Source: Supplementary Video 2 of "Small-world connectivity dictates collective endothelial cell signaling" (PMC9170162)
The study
The authors open small mesenteric arteries freshly isolated from male Sprague-Dawley rats, pin them flat, image calcium in many endothelial cells at once, and use network analysis to ask how the cells' activities are related.

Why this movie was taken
It is part of the basic description of responses to one of two agonists, histamine (His). Cells are loaded with the calcium indicator Cal-520 (brighter when calcium rises) and imaged by widefield fluorescence at 10 Hz. Three columns show 1, 3 and 10 µM histamine, applied separately to the same field with washes between. Top: raw fluorescence (grey, left) and fractional fluorescence F/F0 (blue low, red high; right). Middle: F/F0 traces of the same three randomly selected cells (19, 96, 114; vertical bar 2.0 F/F0). Bottom: heat map of all 152 cells, one row per cell. Traces and heat maps fill in as time runs, on an axis of 0 to 3 min. The time of histamine addition is not stated; the scale bar length is not given in the available caption.

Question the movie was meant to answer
Does endothelial calcium change with histamine at each concentration, and if so when, in which cells and by how much?

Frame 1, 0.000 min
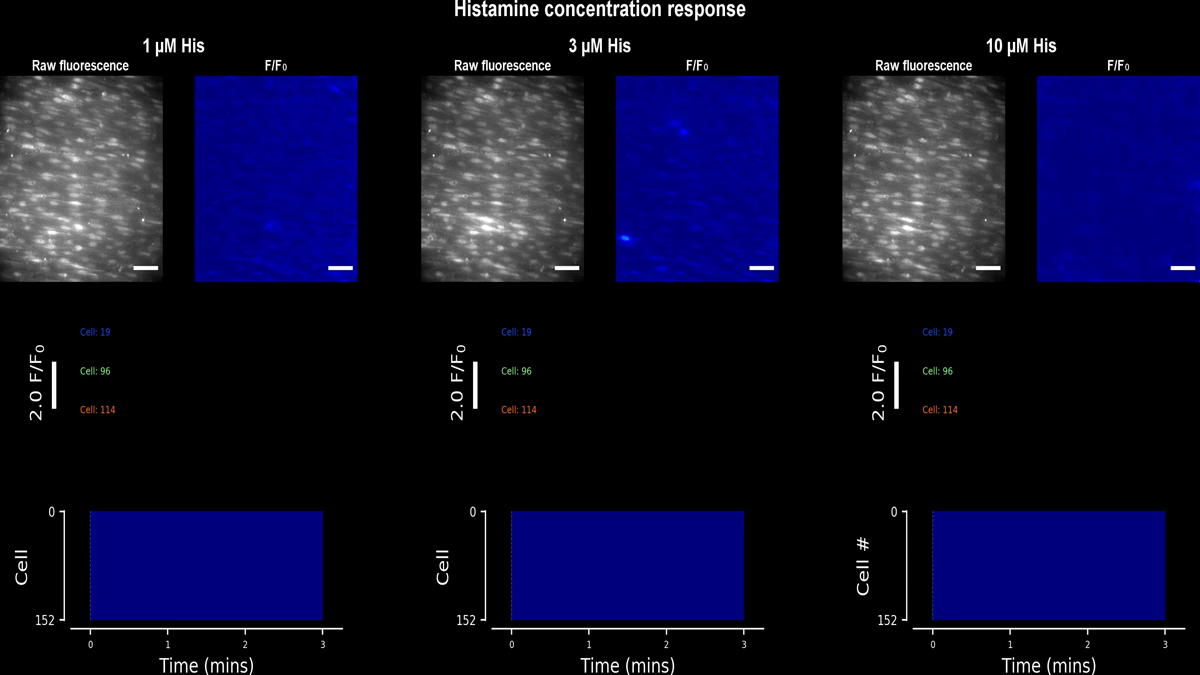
The endothelium here is a single sheet of flat cells lining a small mesenteric artery, elongated in a common direction, presumably along the vessel's former flow axis. Each Cal-520-loaded cell appears as a bright oval, probably its thicker nuclear region, so differences in raw brightness partly reflect thickness and dye loading rather than calcium.

In other endothelial work, histamine binds mainly H1 receptors, and Gq and phospholipase C then make IP3, which releases calcium from the endoplasmic reticulum; calcium entry can prolong the rise. Calcium in turn drives nitric oxide production and opens potassium channels that hyperpolarize the cells, relaxing the underlying muscle. Gap junctions couple neighbours, so a cell's response may depend on its own sensitivity and on its neighbours. Applying 1, 3 and 10 µM to the same cells asks whether rising dose recruits more cells, enlarges each response, or both.

For now the sheet is at rest. F/F0 is low and nearly uniform in all three runs. Two or three small spots are modestly raised before the 3 µM run and fainter ones before 1 µM, probably spontaneous calcium release in single cells; the sheet before 10 µM is almost silent. The traces and heat maps hold no data yet.

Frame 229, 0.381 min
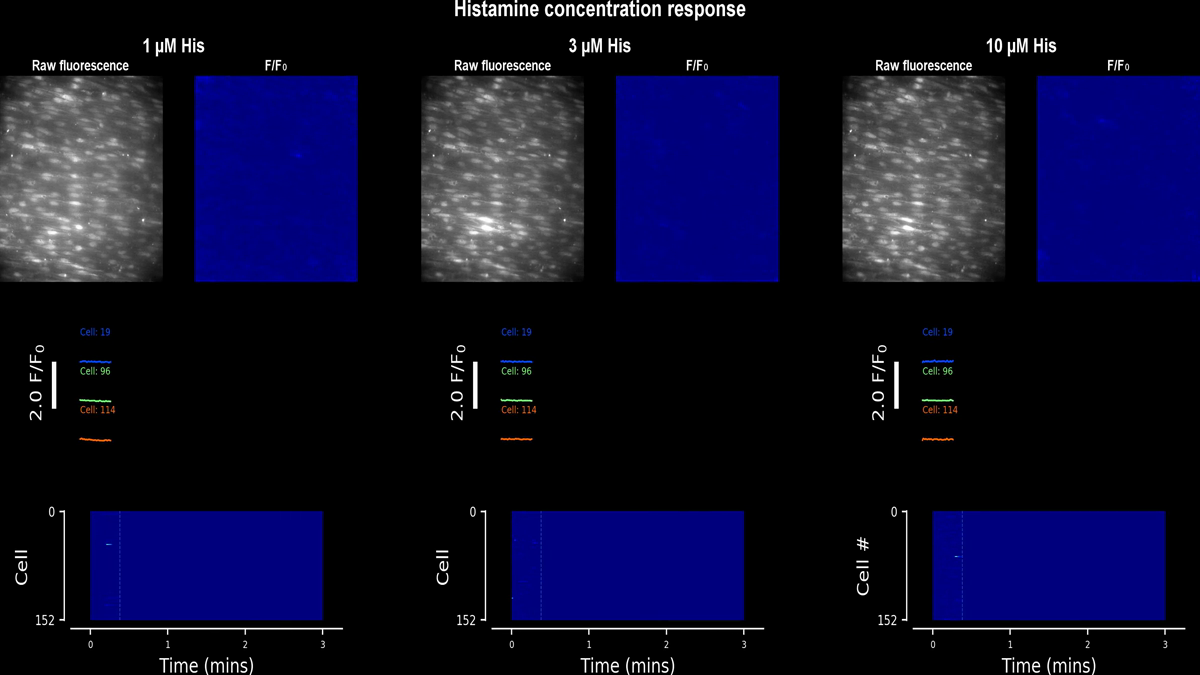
The endothelium is still essentially at rest in all three runs, with calcium rising only in scattered single cells. Most events are brief: one cell before the 3 µM response peaks at about 0.31 min and is back to baseline by 0.38 min, and the short dashes in the 1 and 10 µM heat maps last only a few seconds. Another cell in that run fires three times, at about 0.06, 0.17 and 0.29 min, so some cells release repeatedly without any evident histamine response. The sheet in the 10 µM run, almost silent at first, now shows such events too, the strongest at the field's edge near 0.19 min, so this background activity is not peculiar to one run.

These are probably spontaneous IP3-receptor releases from the endoplasmic reticulum, as reported in rat mesenteric endothelium (PMC6891240), ended by reuptake and extrusion. Most neighbours stay quiet despite presumed gap-junction coupling; in other intact arteries such spontaneous rises also stayed within single cells (PMC4836367). Cells 19, 96 and 114 remain flat. With activity this sparse and no ordering by dose, histamine has probably not yet reached the cells, though its addition is not marked and a lag before responding is possible.

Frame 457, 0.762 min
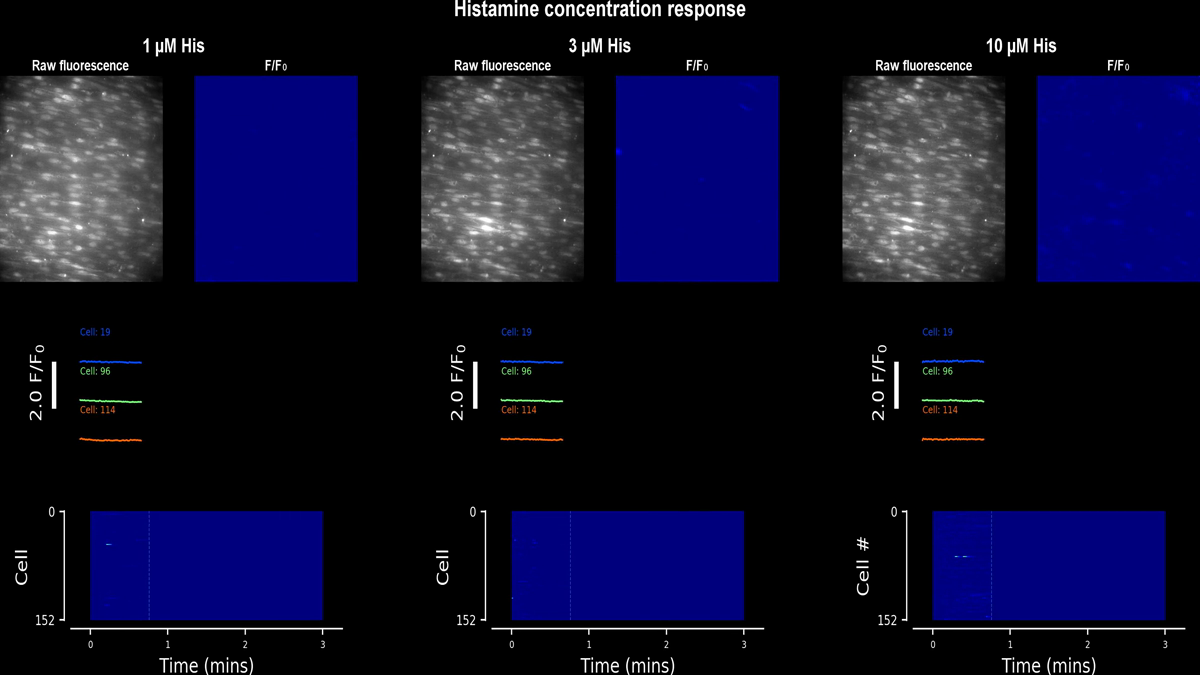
The endothelium remains at rest in all three runs, and its background activity again favours certain cells. In the 10 µM run, one cell raises calcium a second time at about 0.42 min, some 6 s after its first event, giving two dashes in the same heat-map row. Its store evidently recovers fast enough to release again, so such cells are probably more excitable, perhaps through higher resting IP3 or more sensitive IP3 receptors.

In the 1 µM run, an unusually bright, rounded cell rises at about 0.51 min and is still faintly raised when an adjacent cell brightens at 0.64 min; both are quiet by 0.76 min. IP3 or calcium passing through gap junctions could explain this, but one weak pair could equally be coincidence. Any spread stops there.

The 10 µM sheet has several more faint, scattered rises by 0.70–0.76 min. Cells 19, 96 and 114 stay flat, and nothing is synchronous, so a histamine response is still not evident at any dose.

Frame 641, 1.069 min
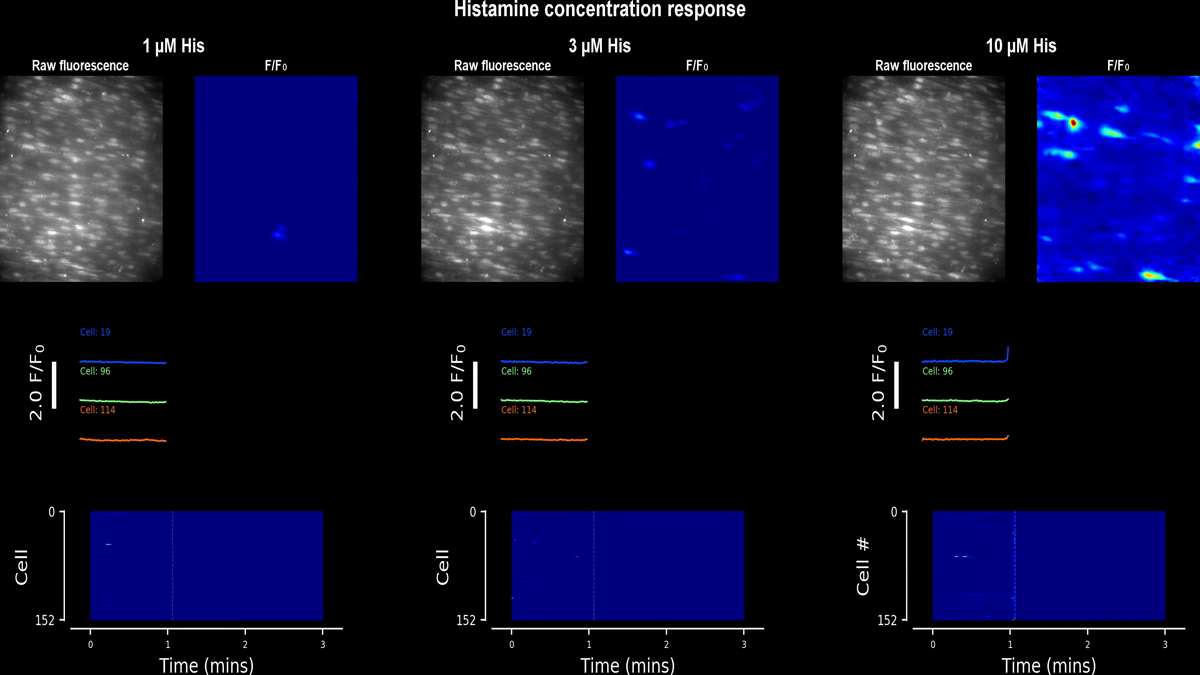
The endothelium has begun responding to 10 µM histamine. Within about 3 s, between 1.02 and 1.07 min, a nearly quiet sheet gains a dozen or so strongly raised cells, with a weaker rise across most of the field. The strongest cells lie in separate places, many toward one end of the field and another group near the opposite edge. That suggests the most sensitive cells fire first on their own rather than one wave spreading from a single origin, although uneven histamine arrival could contribute. The weak rise between them may be early release, or partly out-of-focus light from bright cells.

Cell 19 has climbed steeply by roughly 0.6 F/F0, while 96 and 114 are only starting. This fits IP3 crossing each cell's threshold at its own time, after which calcium probably promotes further release through IP3 receptors.

At 3 µM, several scattered cells rise weakly together, probably the start of a smaller or slower response. At 1 µM, one small local rise begins in the same cell that fired at 0.51 min, so it may be another spontaneous release.

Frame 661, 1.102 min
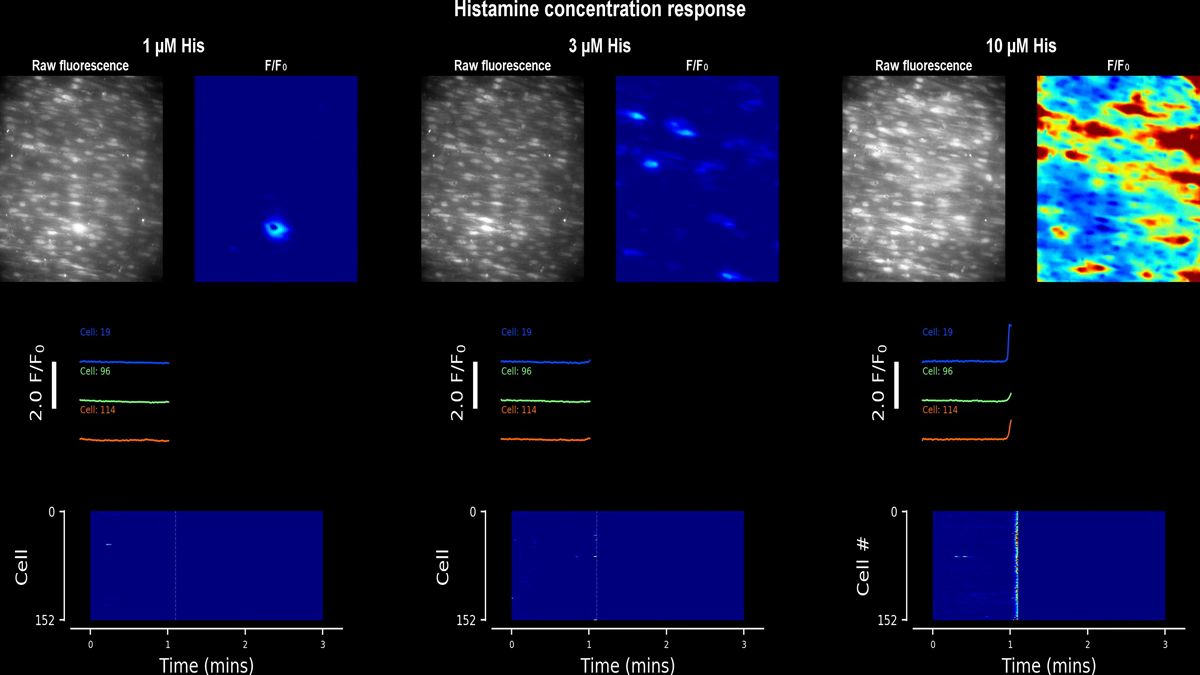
At 10 µM, histamine has turned the scattered first responders into a nearly sheet-wide calcium rise within about 2 s. Early cells strengthen and merge with neighbours into bands along the cells' long axis, while separate foci appear between them. This could combine independent receptor activation with local spread through gap junctions, though widefield blur also joins adjacent cells. One patch between the two early groups lags, so arrival or sensitivity still varies.

Cell 19 gains about 1.5 F/F0 and levels off by roughly 1.08 min, probably as release slows and comes into balance with calcium removal. Cell 114, up about 0.8, and cell 96, only 0.3, are still climbing.

At 3 µM, a handful of separate cells strengthen, several near early 10 µM sites, hinting that the same cells are most sensitive at both doses. At 1 µM, the rise in the cell that fired at 0.51 min grows into a ring. Its bright centre, probably the nucleus, is almost at the top of the recorded brightness range, so the low middle may be clipping rather than a calcium-poor nucleus. The ring remains isolated, and its earlier firing makes spontaneous release at least as likely as a histamine response.

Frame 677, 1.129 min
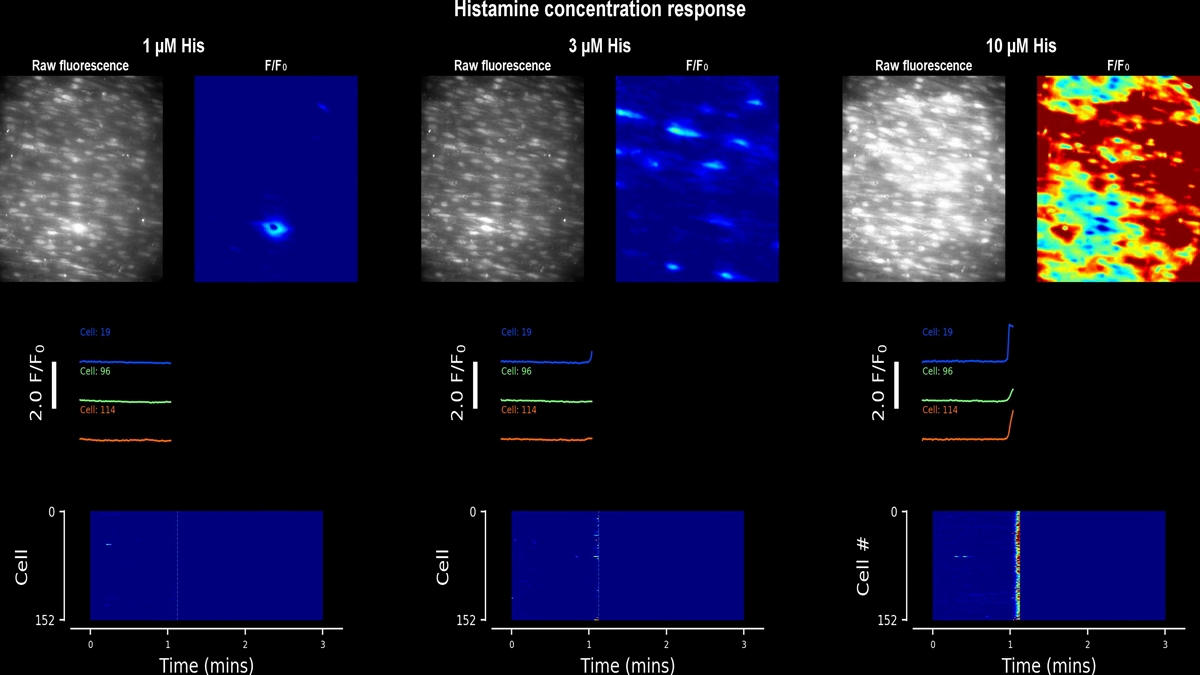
At 10 µM, the endothelium is now recruiting slower cells and raising calcium further in those already responding. Over about 1.6 s, strong responses fill in between the early bands and along one side, partly by expansion from responding groups and partly from separate foci. A patch of the sheet still lags. Cell 19 holds near its plateau, while 114 reaches about 1.2 F/F0 above rest and 96 about 0.5, so rate of rise differs between cells as well as onset. Small oval islands of lower F/F0 inside strongly responding areas may be nuclei, though bright regions saturating the detector could look similar.

At 3 µM, cell 19 now rises by roughly 0.4 F/F0 while 96 stays flat and 114 barely moves. Its early response at both doses supports a stable difference in sensitivity. New cells brighten as one early responder fades, suggesting brief, asynchronous release rather than sustained recruitment. At 1 µM, the ring persists without spreading, and one distant cell brightens only faintly.

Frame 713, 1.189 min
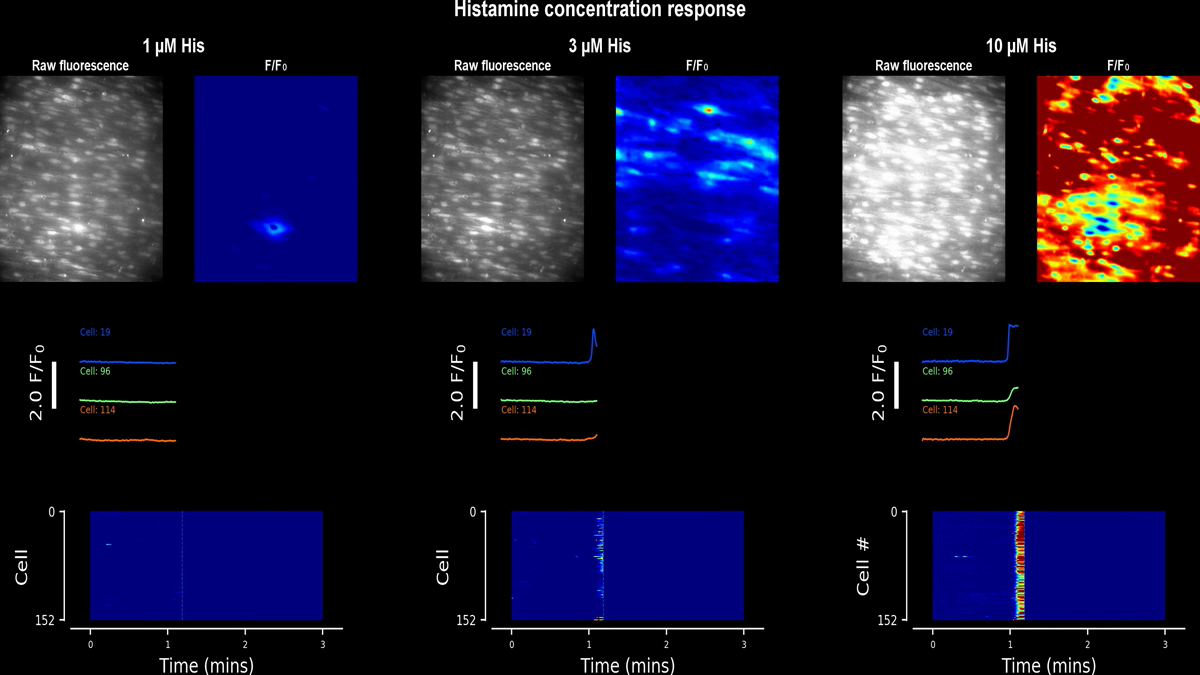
At 10 µM, recruitment is nearly complete and the calcium rise is being sustained. The lagging patch shrinks from its edges but keeps a low core. Cell 114 peaks near 1.4 F/F0 above rest and dips slightly, 96 levels off near only 0.6, and 19 holds around 1.5. Slow cells therefore differ in final size as well as timing.

At 3 µM, cell 19 climbs to about 1.4, almost its 10 µM height, then loses nearly half within about 2 s. In this cell, higher dose mainly prolongs the rise; at 3 µM, IP3 probably triggers a near-full regenerative release but is too low to maintain it against reuptake and extrusion. Cell 114 begins a small rise and 96 stays flat. The earliest responders fade as adjacent cells brighten into a band across one part of the sheet, consistent with local coupling or shared sensitivity.

At 1 µM, the ring dims without recruiting a visible group of neighbours. Its site stays quiet at 3 µM while many other cells respond there. A cell truly more sensitive to histamine should have fired at the higher dose, so this favours spontaneous release.

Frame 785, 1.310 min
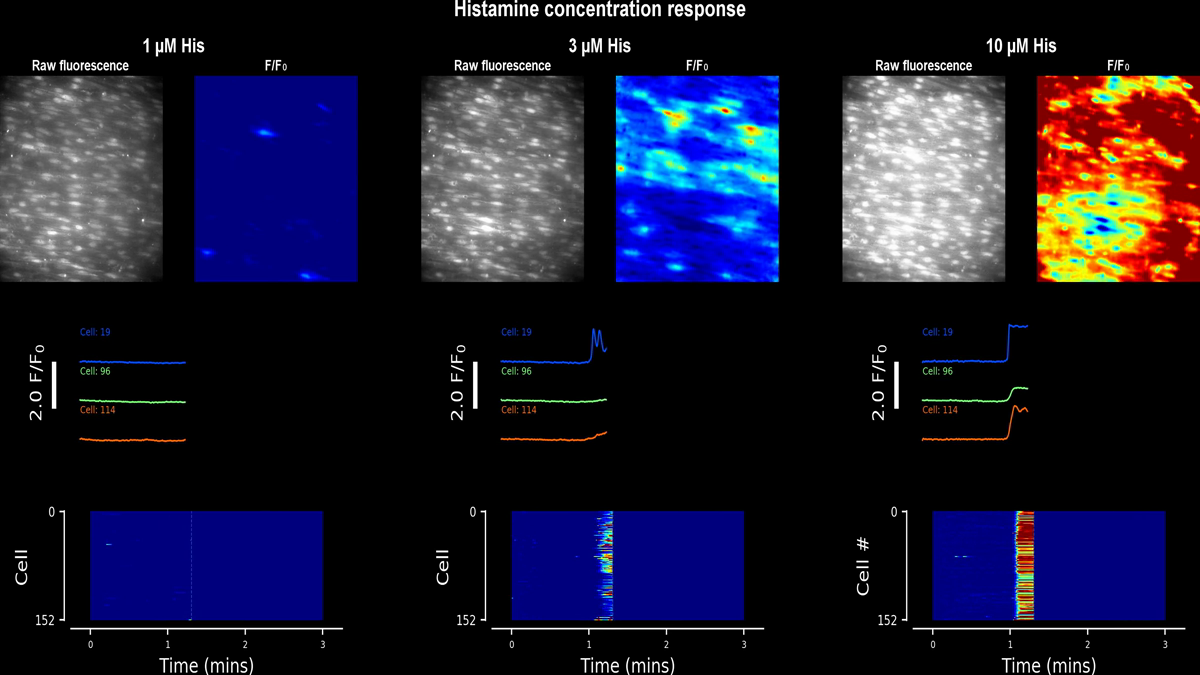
At 3 µM, cell 19 now oscillates: it reaches a second peak about 5 s after the first and about as high (1.4 F/F0), falls again to roughly 0.5, then turns slightly upward. The store evidently still holds releasable calcium, so moderate IP3 probably lets calcium alternately promote and inhibit IP3 receptors between rounds of reuptake. Peaks move among cells out of step, while a lower shared rise fills one half of the sheet and largely stops at its border. Local coupling, regional sensitivity or blur could produce the shared rise. Cell 114 creeps to about 0.3 and 96 barely moves.

At 10 µM, calcium is easing from its peak around the low core and in scattered patches. Cells 19 and 96 hold their plateaus, while 114 wavers just below its maximum, so strong stimulation mostly sustains calcium.

At 1 µM, the ring fades by about 1.27 min and a few distant cells brighten separately by 1.31, perhaps sparse recruitment of the most sensitive cells.

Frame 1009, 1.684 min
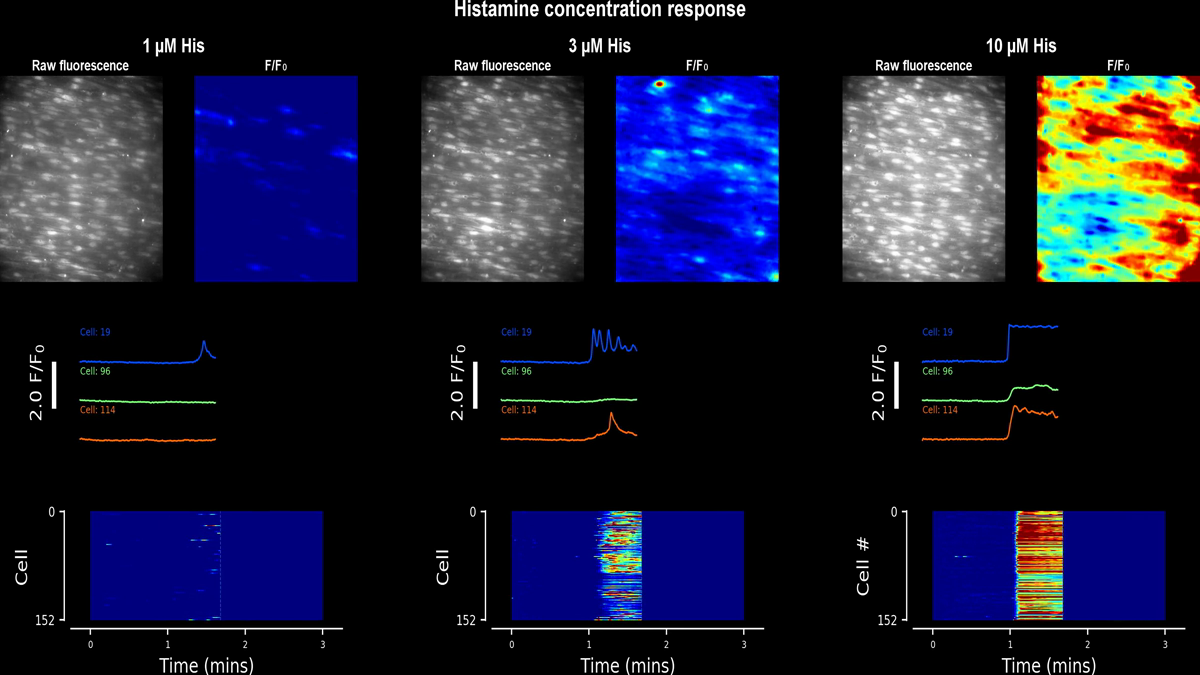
The endothelium now gives a clear, sparse response to 1 µM histamine. More scattered cells fire briefly than at rest, and cell 19 climbs slowly from about 1.45 min, peaks near 0.9 F/F0 above rest at about 1.54, then falls to 0.2. If addition times match, its onset comes earlier with each higher dose, as expected if IP3 reaches threshold sooner.

At 3 µM, cell 19 keeps oscillating about every 5–7 s. A third peak near 1.33 min is as tall as the first two (1.4); only then do peaks shrink, to 1.1 and then 0.7–0.8 above rest on a floor near 0.5, perhaps through partial store depletion or receptor desensitization. Cell 114 makes one spike of about 1.1 near 1.37 min. The shared rise fades, though single cells still flare.

At 10 µM, the low core widens as calcium declines. It overlaps the region weakest at 3 µM. That region is brighter at rest, which lowers a fractional signal, but at 3 µM its absolute fluorescence rise is also only about half that of the responsive half, so sensitivity probably differs by region. Cell 114 eases to about 0.9–1.0; 96 drifts up slightly, then slips back; 19 stays flat, though its brightest part sits near the top of the recorded range, which could hide small oscillations.

